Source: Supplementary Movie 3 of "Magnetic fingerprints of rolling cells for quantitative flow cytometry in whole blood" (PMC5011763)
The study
The authors build a flow cytometer that reads cells magnetically instead of optically. Cells carrying antibody-coated magnetic nanoparticles are drawn to the floor of a microfluidic channel by a permanent magnet, guided by NiFe stripes, and carried by flow over a bridge of giant magnetoresistance (GMR) resistors.

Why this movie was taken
It tests the device on human monocytes labelled directly in blood from healthy donors, probably with anti-CD14 nanoparticles. It is a screen recording of the LabVIEW control panel. Top: greyscale camera view (no fluorescence; the paper gives 200x magnification and 30 frames per second). Middle ("Measurement"): sensor output amplitude. Bottom ("Measurement filtered"): the same signal after filtering. Amplitude axes can rescale, so read the numbers. A buffer number is shown, but no clock or scale bar. Not stated for this movie: flow rate, exact field of view, and whether the blood was undiluted or diluted 1:50 in PBS after labelling.

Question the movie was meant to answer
What do the camera view and the sensor signal show as the labelled blood sample flows through the device?

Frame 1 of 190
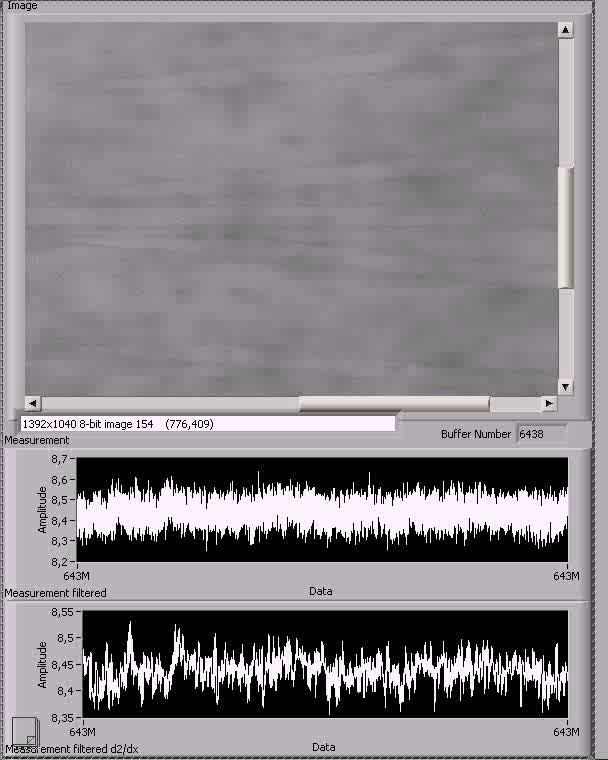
The sample is human blood, in which monocytes are a rare minority: known counts are a few hundred per microlitre, against about five million red cells. Monocytes display CD14, the lipopolysaccharide co-receptor, densely on their surface, so anti-CD14 nanoparticles (the probable label) should coat them and largely spare red cells, platelets and lymphocytes. The magnet then pulls the coated monocytes to the channel floor, the NiFe stripes line them up, and flow carries them over the GMR bridge. Each cell's stray field should give a brief signal with opposite-signed lobes, while unlabelled cells, almost non-magnetic, should pass silently. The test is whether monocytes can be detected this way in a crowd that defeats optical counting.

At this moment blood appears to be streaming through: the camera shows only blurred streaks and patches elongated along one axis, as expected of many cells moving during an exposure, and no single cell or monocyte can be identified. The sensor reports no clear cell passage. The raw output is a noise band of about 8.3–8.6 around 8.43, and the filtered trace mostly stays between 8.37 and 8.50. Two small early rises to about 8.53 could be weakly labelled cells or nanoparticle clumps, but they barely clear the noise and lack a distinct opposite lobe.

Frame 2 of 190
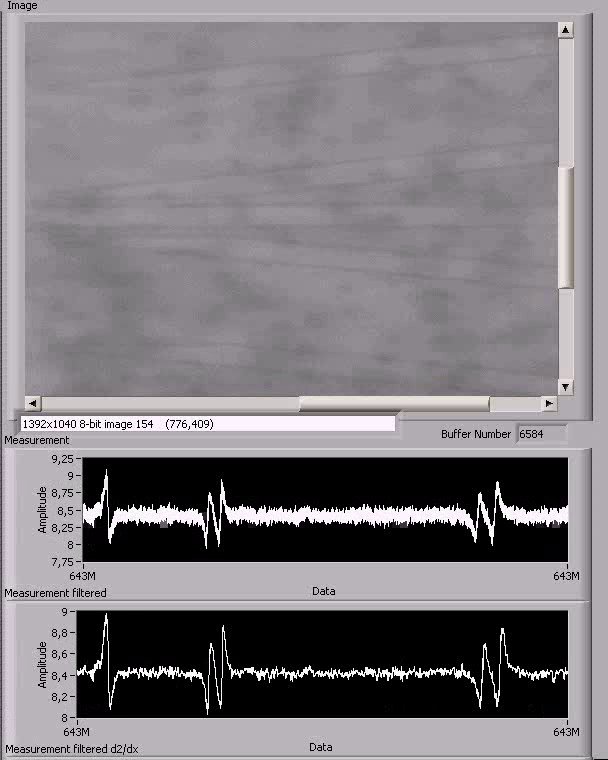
Strongly magnetic objects, most likely nanoparticle-coated monocytes, have now crossed the GMR bridge and left three separate signals. The filtered trace swings between about 8.05 and 8.98, far beyond its resting noise; the traces look flatter only because the axes widened. Two events share nearly the same down-up-down-up shape. That repeat fits one cell passing successive sensing elements in the bridge, its stray field reversing sign across each, better than two cells that happened to follow at the same spacing twice. The first event has only two lobes, up then down, so its carrier may have crossed a different part of the bridge; a nanoparticle clump also remains possible.

The buffer number has jumped by 146, about 4.9 seconds if buffers are camera images at 30 per second, while one trace holds only about 2 seconds. Roughly 2.8 seconds of signal were therefore never shown, and other carriers could have passed then.

Between events the baseline stays near 8.42 while blood appears to keep streaming, consistent with unlabelled cells being magnetically silent. Faint converging lines, probably the NiFe guides, show through the blur, but no sensor does. The camera seems to watch blood on its way to the bridge, so it cannot show which cell made a signal. The earlier small rises now look like noise or very weak labelling.

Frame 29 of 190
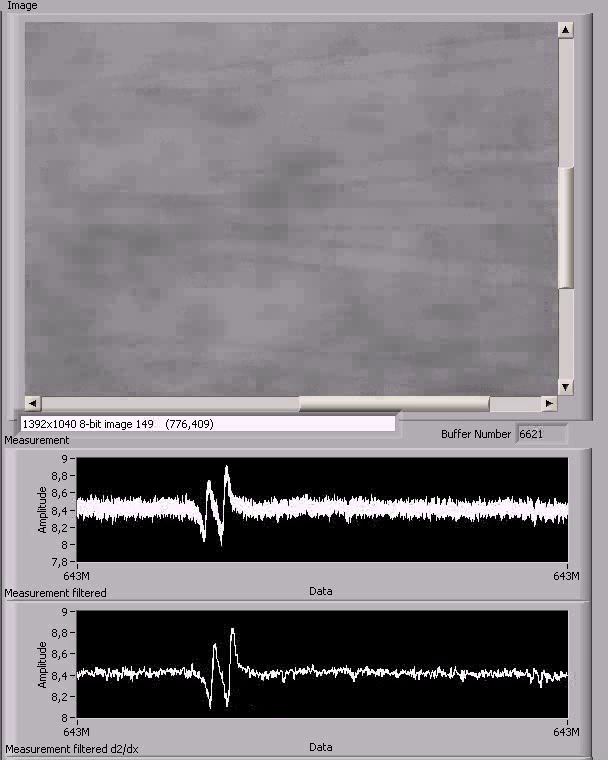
No new strongly magnetic carrier crossed the bridge in this interval: the trace scrolls, newest data entering at the right, so the remaining waveform is the third event already noted, while the first two have scrolled out. If the buffer number counts camera images at 30 per second, the 37 elapsed buffers make this silent stretch about 1.2 seconds. Blood still streams as shifting blurred patches, yet the filtered signal stays near 8.4, as expected when unlabelled red cells carry almost no magnetic moment and labelled monocytes are sparse. Small late dips to about 8.3 are too weak to call a cell.

The third event refines the earlier match: its lobes resemble the second's in height but are spaced about 1.5 times wider. This suggests a carrier of similar magnetic strength moving more slowly, perhaps rolling along the floor or held back by contact with it. Its gradual return to baseline could also reflect a trailing clump or uneven labelling.

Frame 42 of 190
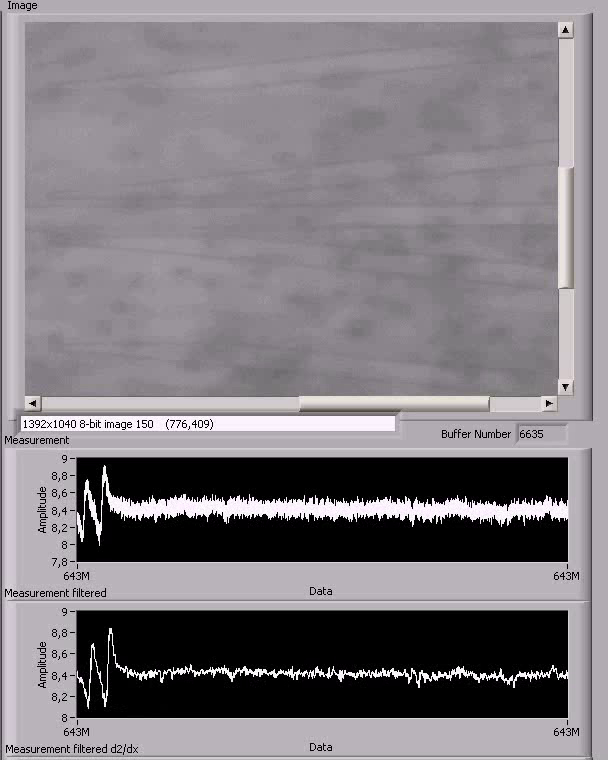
The sensor has stayed magnetically quiet while blood cells keep flowing toward it. No new carrier crosses the bridge; the third event only scrolls toward the older end of the trace. If the buffers are camera images at 30 per second, the 14 new ones add about half a second. Counting the quiet signal already on the trace, about 1.9 seconds have passed since the third carrier. By the same scale, that carrier's four extremes spanned about 0.09 second.

Dark, rounded patches now stand apart, with the converging guides clearer between them. They are probably out-of-focus cells or small red-cell groups, but compression also varies, so this need not mean fewer cells. Such patches are present in every image while the signal shows no multi-lobed response, supporting the idea that most cells here carry too little label to detect. None can be identified as a monocyte.

New dips to about 8.3 are real features of the recorded trace, since they scroll with it. Without clear opposite lobes, they could be noise or weakly labelled or distant carriers.

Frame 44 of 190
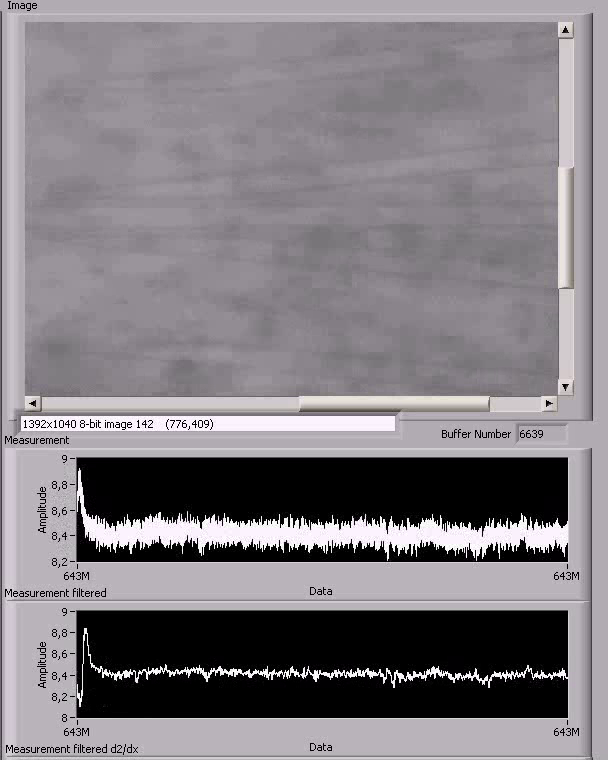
The bridge stays magnetically quiet while unlabelled blood cells, most likely red cells, keep flowing toward it. Although single patches are hard to follow, the whole pattern matches the previous image best when shifted by about a sixth of the view's width toward the converging ends of the guides. Four buffers have passed, about 0.13 second if they are camera images at 30 per second, so at this pace blood would cross the view in a little under a second. The camera thus shows blood being carried along the guides, with its speed known only in view widths because there is no scale. No monocyte can be picked out.

The third carrier's record is now leaving the display, and the newly added signal stays near 8.4 with no paired lobes. The thicker-looking raw noise comes from a narrower axis, not from more magnetic material.

The silence since the third carrier is now about 2 seconds. Such a gap, after three closely spaced events, probably reflects sparse, irregular arrival of labelled cells, though lost or weakly labelled monocytes cannot be excluded.

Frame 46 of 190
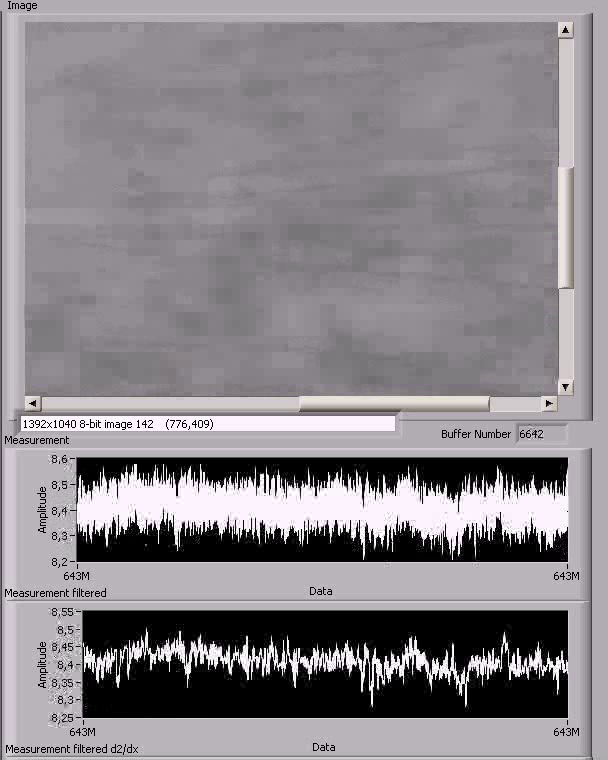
Every sample still on display comes from blood without a strongly magnetic carrier: the third carrier's waveform has scrolled off, and the filtered signal now spans only about 8.28–8.50, roughly a quarter of the earlier events' swing. The axes narrowed to fit, so the trace looks livelier although the bridge senses no more magnetic material. Matching the dips across the three new buffers gives a display length of about 2 seconds, so the silence is now about 2.1 seconds.

This window shows what the unlabelled background contributes: slow drift, perhaps thermal or electronic, plus noise. The two scrolling dips to about 8.28 are each followed by a small rise, which could be weakly labelled or distant carriers passing slowly, but both stay too close to noise to count.

Blocky compression hides cell shapes in the camera view, so no monocyte can be read from it, but the broad blood pattern has again shifted toward the converging guide ends, consistent with continuing flow at a similar pace.

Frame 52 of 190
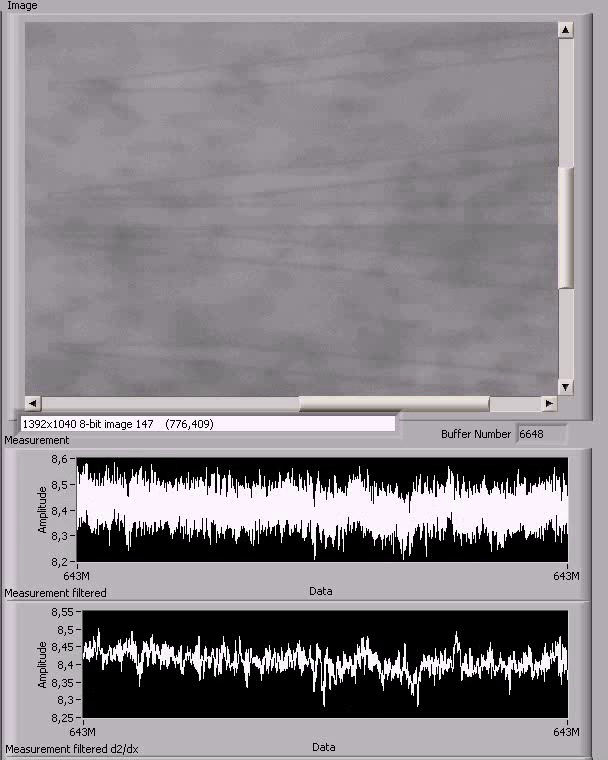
The bridge still meets no strongly magnetic carrier, while blood keeps moving toward it. Six buffers add about 0.2 seconds, taking the silence to roughly 2.3 seconds, and the older dips scroll by about a tenth of the display, which supports the 2-second window.

The newest filtered signal climbs gently from about 8.39 to 8.43. That is within the earlier drift and has no opposite lobe, so it is probably baseline wander, though the start of a weak or slow passage cannot yet be ruled out.

The converging NiFe guides now stand out and hold their place, while soft dark patches, probably out-of-focus blood cells or groups of them, shift along them toward their converging ends within about 0.1 second. This separates fixed chip from moving blood better than before. The guides sharpened while the buffer number stayed the same, so their visibility reflects video compression, not fewer cells. No monocyte can be identified along them.

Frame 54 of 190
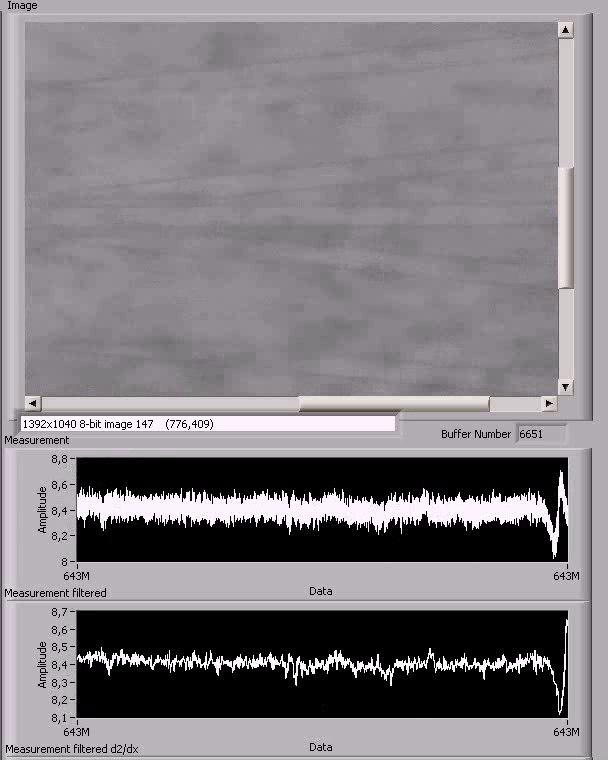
A strongly magnetic carrier, most likely a nanoparticle-coated monocyte, has reached the bridge and ended the silence after roughly 2.4 seconds. Within three buffers, about 0.1 second if they are camera images, the filtered signal falls to about 8.1 and swings up to about 8.65, well outside the drift that unlabelled blood produced. Down-then-up is how the second and third events began, so this carrier may be entering the sensing elements the same way, but the record stops mid-passage and cannot yet show a second pair of lobes.

The raw signal has already peaked near 8.7 and turned down while the filtered one still rises, because filtering delays it slightly. The two raw extremes lie only about 0.03 second apart, indicating a quick transit. The gentle rise I called baseline wander directly precedes the dip, so it may have been the approaching carrier's distant field.

Blood patches shift again toward the converging ends of the guides. Because the view shows the guides but no sensor, the carrier has probably already left it, and no monocyte can be matched to the signal.

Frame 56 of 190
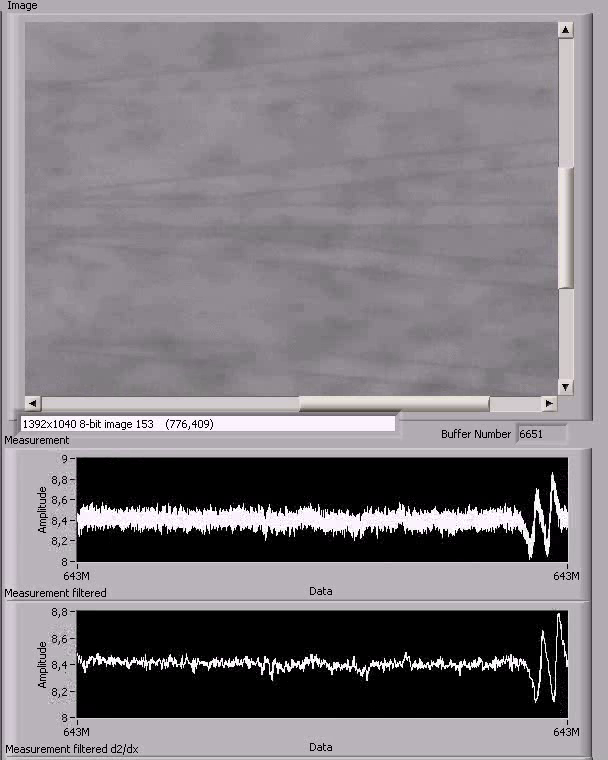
The carrier has completed its crossing, and its signal matches the second and third events: the filtered trace runs down to about 8.12, up to 8.66, down again to 8.12, up to 8.78, then back near 8.4. A third down-up-down-up signal strengthens the reading of one magnetic object, probably a nanoparticle-coated monocyte, passing successive bridge elements. A doublet or nanoparticle clump could still do this.

On the 2-second display, the four raw extremes span about 0.1 second, nearly the same as the third carrier's 0.09 and longer than the second's 0.06. The second carrier may therefore have been the unusually fast one, and the prompt recovery suggests no trailing material. The filtered swing, about 0.66, is below the second's and third's 0.82 and 0.74, so this carrier may bear fewer nanoparticles or ride higher above the sensor, where its field weakens steeply. Its last peak is taller than its first, as in both earlier four-lobed signals, which points to unequal sensing elements rather than to a cell sinking as it crosses.

The camera stays on the same buffer while the trace advances about 0.1 second, and it shows guides but no sensor, so it cannot show which cell crossed.

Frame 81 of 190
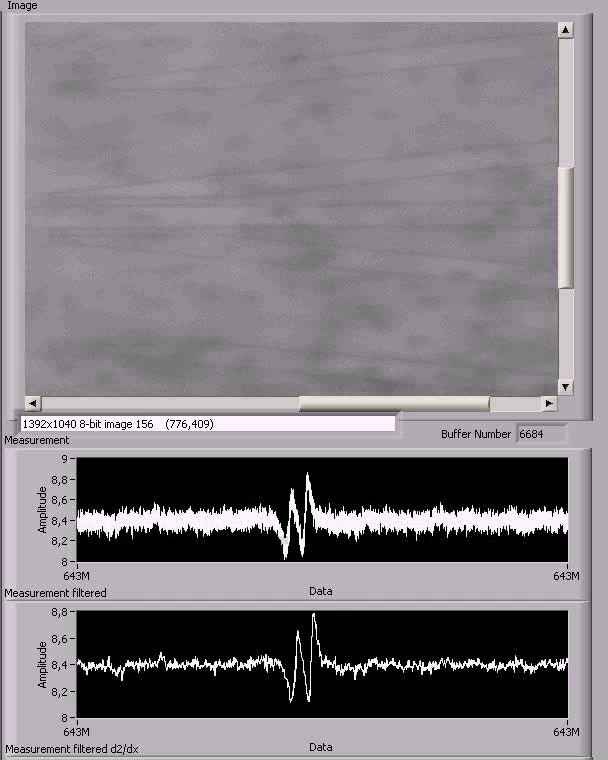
The fourth carrier, probably a labelled monocyte, seems to have been swept clear of the bridge, and no strong carrier has followed. Its four-lobed record only scrolls back, while the newer signal settles at about 8.4, its level before the crossing. A coated cell stuck on a sensing element would probably leave a lasting offset, unless the electronics remove steady signals, so flow appears to overcome the magnet's hold here.

The record has moved back by half the 2-second display, so about 1 second of quiet has followed. The 33 new buffers agree, since the trace had already run about 0.1 second ahead of the buffer number at the crossing.

I called the recovery prompt, but it is followed by a shallow sag to about 8.33, lasting roughly 0.1–0.2 seconds. Weakly magnetic trailing material could cause it, but earlier drift and dips were as large.

Blood keeps drifting along the fixed guides toward their converging ends while the bridge records no strong response, supporting sparse carriers among mostly unlabelled cells. Still, no monocyte can be recognised.

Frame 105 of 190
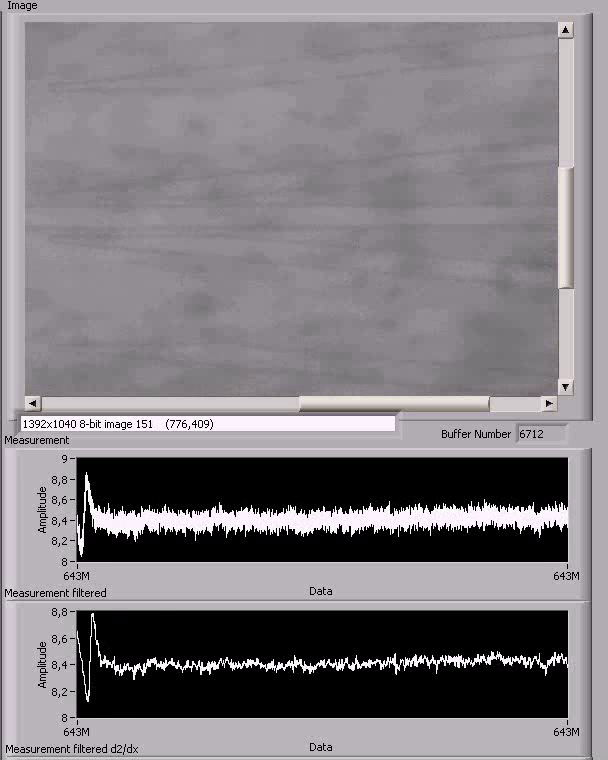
No strong carrier has followed the fourth one, so the bridge is again sensing mostly unlabelled blood. The 28 new buffers, about 0.9 seconds if they are camera images, carry the fourth waveform to the oldest edge of the display, and the filtered signal after it stays between about 8.32 and 8.5 with no paired lobes. This second silence has reached about 2 seconds, approaching the one before the fourth carrier. That fits labelled monocytes arriving sparsely and irregularly, though weakly labelled cells could still pass unseen.

The newer baseline climbs slowly from about 8.39 to 8.44 over the better part of a second, and no carrier has yet arrived. A single cell crosses in about 0.1 second, so this is probably thermal or electronic drift. It weakens my suggestion that the similar rise before the fourth event was an approaching cell's distant field.

Blood patches keep rearranging over the guides, but no monocyte can be identified.

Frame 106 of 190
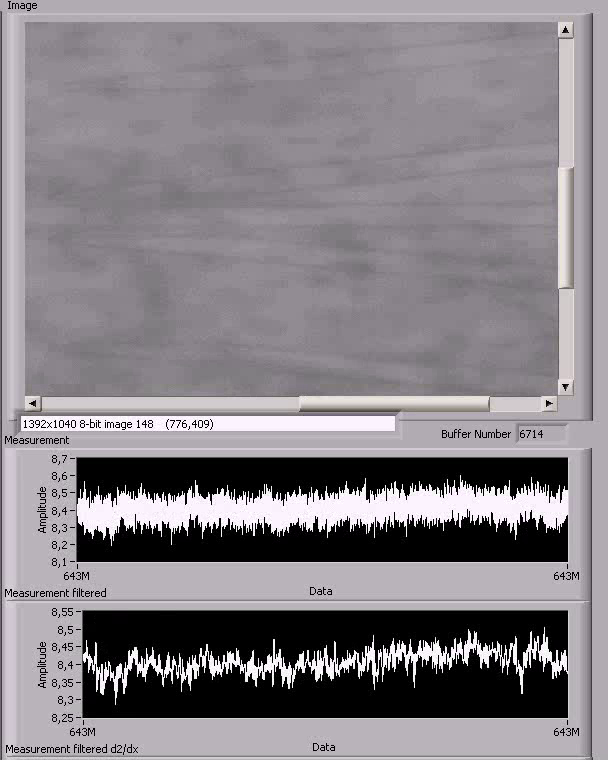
The whole display now records blood without a strongly magnetic carrier: the fourth waveform has scrolled off, so the silence is about 2.1 seconds. The trace looks rougher only because its axes narrowed; the filtered signal still spans just 8.29–8.50, about a third of the fourth carrier's swing.

That floor sets which cells can be counted. In human blood generally, a minority of monocytes, the non-classical subset, carry little CD14 [PMC6676221], so if CD14 is the target they would probably bind fewer nanoparticles and could pass hidden in this noise. The newest signal is a possible but unconvincing example: it dips to 8.32, rises to 8.50 within about 0.1 second, then falls to about 8.4. Other isolated dips are as deep, and the raw trace barely shows this one.

The slow climb is levelling off or turning back without a carrier, which favours drift. Blood patches shift along the guides, but no monocyte is recognisable.

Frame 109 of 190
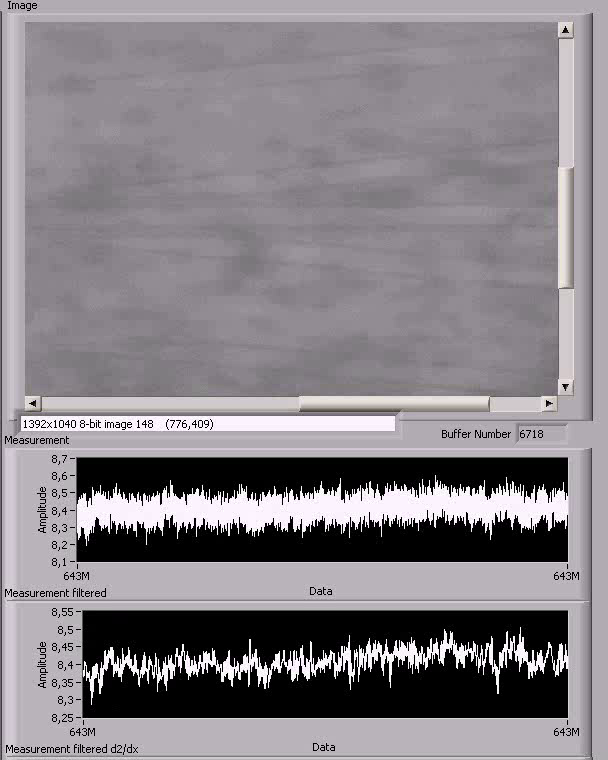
No strong carrier reached the bridge, so it is still sensing mostly unlabelled blood; four new buffers, about 0.13 seconds if they are camera images, bring this silence to roughly 2.2 seconds.

The weak candidate I noted, a dip to 8.32 followed by a rise to 8.50, has not developed like a carrier. The newest filtered signal only ripples between about 8.37 and 8.46, without the second deep dip and peak of a full four-lobed crossing. Its two extremes also lie about 0.1 second apart, the time the fourth carrier needed for all four lobes. A weakly coated monocyte would therefore have to be moving several times more slowly, so noise is the simpler reading, though a slow passage might not yet be complete.

The baseline has levelled near 8.4, again favouring drift. The blood pattern has moved by nearly a fifth of the view toward the converging guide ends, so flow continues, but no patch can be recognised as a monocyte.

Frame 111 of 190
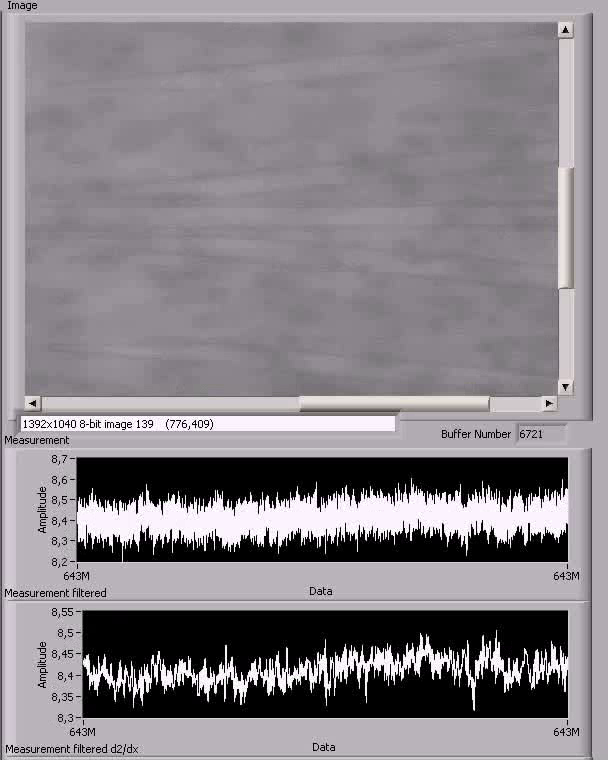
The bridge still senses only blood without a strongly magnetic carrier. Three new buffers, about 0.1 second if they are camera images, take the silence to roughly 2.3 seconds, comparable to the gap before the fourth carrier, and so in keeping with sparse labelled monocytes.

The slow passage I left open for the weak candidate now looks unlikely. Its dip to 8.32 and rise to 8.50 have only scrolled back, and about 0.3 second of signal has followed the rise. At that spacing, a second dip and peak should have appeared by now, yet the filtered trace merely ripples between about 8.36 and 8.47. Noise is the better reading, although a single weak passage over part of the bridge cannot be excluded.

The soft dark patches, probably blood cells or groups of them, have moved on toward the converging ends of the fixed guides, so flow evidently continues without a detectable magnetic response. No monocyte can be recognised.

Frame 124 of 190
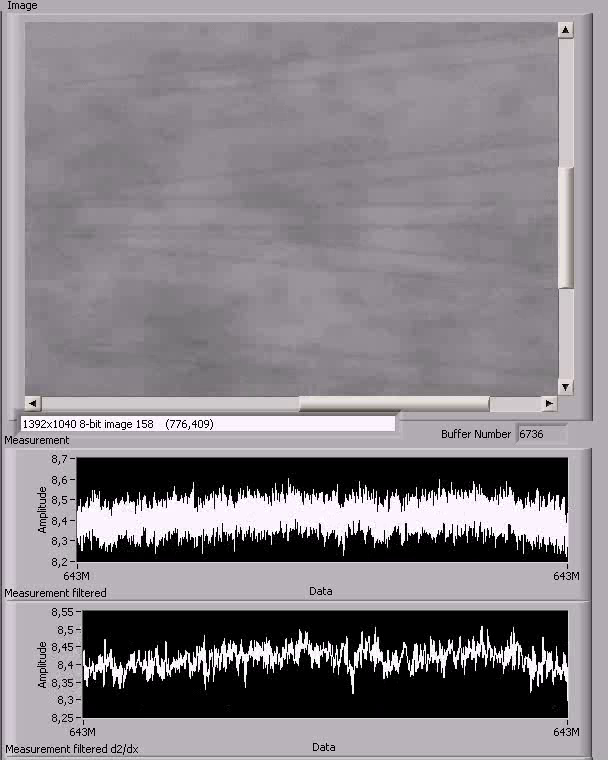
A strongly magnetic carrier may just be reaching the bridge, but the record ends too early to tell. The newest filtered sample drops to about 8.29, slightly below the dips on the previous display, and the display has widened its axis to include it. The second, third and fourth carriers also began with a fall, but theirs went to about 8.1 and was followed by opposite lobes, so this could still be noise. The signal had already sagged from about 8.45 to 8.39 over a few tenths of a second. That is slow for a single cell, and the reversal of the earlier climb fits drift.

Until that drop, the bridge sensed mostly unlabelled blood. Fifteen buffers add about 0.5 second if they are camera images, so the silence is now about 2.8 seconds, longer than the 2.4 seconds before the fourth carrier. The weak candidate has scrolled back without a second dip and peak, supporting noise.

Broader dark patches, perhaps out-of-focus groups of blood cells, shift along the fixed guides, but with no sensor in view none can be linked to the drop.

